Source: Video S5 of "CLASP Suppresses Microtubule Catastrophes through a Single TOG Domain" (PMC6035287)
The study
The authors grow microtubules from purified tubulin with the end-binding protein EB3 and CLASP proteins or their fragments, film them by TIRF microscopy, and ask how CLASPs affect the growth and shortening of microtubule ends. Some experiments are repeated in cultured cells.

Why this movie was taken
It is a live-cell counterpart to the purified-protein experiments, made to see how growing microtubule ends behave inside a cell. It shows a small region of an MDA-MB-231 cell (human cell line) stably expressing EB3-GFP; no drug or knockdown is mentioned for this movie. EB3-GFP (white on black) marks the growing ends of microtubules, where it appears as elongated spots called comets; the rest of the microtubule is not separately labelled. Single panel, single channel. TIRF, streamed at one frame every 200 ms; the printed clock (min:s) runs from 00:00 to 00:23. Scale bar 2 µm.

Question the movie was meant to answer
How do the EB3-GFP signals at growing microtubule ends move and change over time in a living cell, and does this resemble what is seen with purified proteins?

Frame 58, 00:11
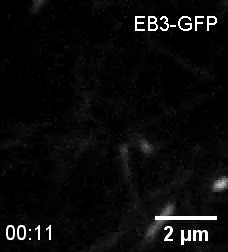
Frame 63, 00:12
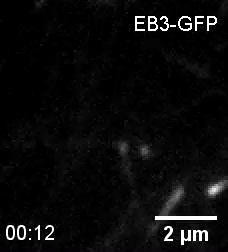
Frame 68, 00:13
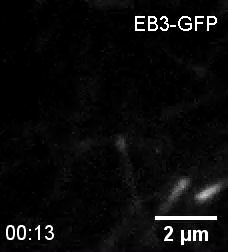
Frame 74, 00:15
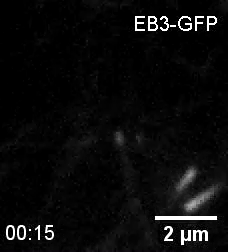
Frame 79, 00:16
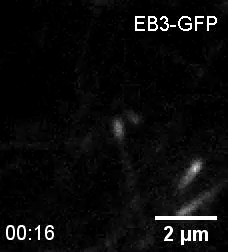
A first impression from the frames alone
The two EB3 sites travel together while the distance between them shrinks. Seen: between about frames 61 and 86 both sites move roughly 1 µm in the same overall direction, although the side site fades around frames 67-68, returns dimly by 71 and jumps between positions. Their separation falls from about 0.9 µm (frames 37-47) to about 0.8 µm (54-61), 0.65 µm (71-77) and 0.5 µm (84-86). The side site swings from ahead of the rear site to beside or slightly behind it, then briefly ahead again. A faint arc joins them in several frames. Inference: a hook attached to the growing end, whose free length is used up as lagging protofilaments catch up, predicts both shared travel and a steadily shorter separation. A separate stalled microtubule should stay put, and a separate growing one has no reason to keep closing on its neighbour. The notes treat these shifts one at a time. The break in signal near frames 67-70 remains the weak point.

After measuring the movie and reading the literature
Hooked microtubule tip caught by rear growing site
At one bent microtubule end in one living cell, two growth-marker spots end up closer together after both have moved about 1 µm the same way, but they do so in steps, and the source paper already shows this same event as the repair of an incomplete, curled tip.

What cannot be tested comes first. This is one microtubule end in one cell (1 of 1), with no tubulin label, so whether the hook is a partial tube, and whether it is continuous with the tip, can only be inferred.

What is seen: after the end splits, a leading EB3 site sits on a hook and a rear site on the straight part. Separation falls from about 0.95 um (frames 33-45) to 0.73 (51) and 0.55 (84-86). Between frames 61 and 86 both sites move about 1 um the same way. The trailing lattice hardly moves, so drift is not the cause.

Several measurements go against the smooth account. Separation is flat over 51-66. The sites move oppositely in 51-61, and the side site is still in 80-86. Much of its travel comes in two bursts, 66-70 and 74-77, and step-by-step correlation is weak (r 0.32-0.38). In 67-69 the side site is near noise, and the faint joining arc, clear in 37-60 and 75-86, is not above an empty-field null in 66-74. A second extension after loss of the first is about 30% likely; a separate microtubule about 10%.

The proposed test, arc lost against rear advance, could not be done reliably. My arc tracer gave a slope of 0.29, but on synthetic tight hooks it returned nearly the chord (1.11 um read as 0.74). I withdraw that number and the leading-end speed drawn from it. A looser bound remains: a hook that is only used up would need at least 1.7 um of length at frame 51, more than the visible arc allows in projection. So pure consumption is disfavoured, not excluded.

After the side site goes, the comet roughly doubles in brightness (84 to 165) and speeds up from 0.25 to 0.43 um/s, near the roughly 0.35 um/s the paper plots for control cells (Fig 4E). That fits a restored end.

The source paper already has this. Its Video S5 legend names tip repair with splitting and curling; Fig 7H marks both sites on this end and shows their convergence in a kymograph; Fig S7L draws the mechanism, with the leading end still growing. Video S4 shows similar repair with purified proteins. The nearest other papers opened are PMC8713758 and PMC7280784.

Tip repair is about 85% likely for this event, and not new. What is left is a small descriptive remainder: stepwise motion of the side site, and a rear comet slower than the repaired end, opposite in order to Fig 7C, in a single case.

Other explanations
1) First hook lost EB3 or broke at 66-69 and a second extension of the same end made the later site: about 30%, as a variant within tip repair. For: about 10 px jump through near-zero signal, dimmer later site, ridge at null in 66-74. Against: weak intermediate positions in 68-70, separation similar across the gap (0.75 to 0.66 um). Not resolved.
2) Separate neighbouring microtubule: about 10%. For: the gap; the side site still in 80-86 and then passed; an unrelated spot beside this microtubule after frame 110. Against: curved arc from the rear tip in two periods; the 74-77 burst (0.8 um/s) exceeds the growth speeds measured here (up to 0.43), though it includes a frame of SNR 2.6; no track leading to the side site from elsewhere seen by eye.
3) Tilt out of the TIRF plane: likely contributes to dimming and to projected shortening at 66-75; cannot be tested without axial data.
4) Drift or compression artefact: under 2%.
5) Pure consumption of a hook that no longer grows: about 10%; disfavoured by the length bound, not excluded.

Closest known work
PMC6035287 (source, opened): the same event, same explanation, kymograph of convergence and post-repair acceleration. Left over: numbers per frame and the stepwise motion, in 1 event.
PMC8713758 (opened at passages): split comets when stalled protofilaments regrow, faster rear comet fusing with the leading one; purified proteins, shown as kymographs.
PMC7280784 (opened at passages): curled partial ends made with a kinesin-5 dimer, turned by CLASP into straight microtubules; purified proteins.
PMC12146719 (opened at passages): modelling of bent protofilament clusters; no two-comet dynamics in the passages read.
PMC4600729 (abstract only): kinesin-5 gives curved growing ends.
Doodhi 2016: cited by the source; not found in search, not opened.

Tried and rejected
Withdrawn from my first version: the arc-loss slope of 0.29 as a quantitative result, and the leading-end growth rate of 0.12 um/s derived from it. The arc tracer failed synthetic tight hooks. Also withdrawn: leading-end growth as new, since Fig 7C and S7L already have it.
Rejected: steady closure (flat in 51-66); tight co-motion (r 0.32-0.38); drift or splicing. Not shown: continuity across 66-74. A right-hand comet tried as a drift reference was dropped because it grows. Side-site fits after 86 (SNR mostly 1.5 or below) are not used. A first speed script crashed and was rerun. Not run: comparison with random neighbouring comet pairs, because the field has no other pair within 1 um long enough to track.

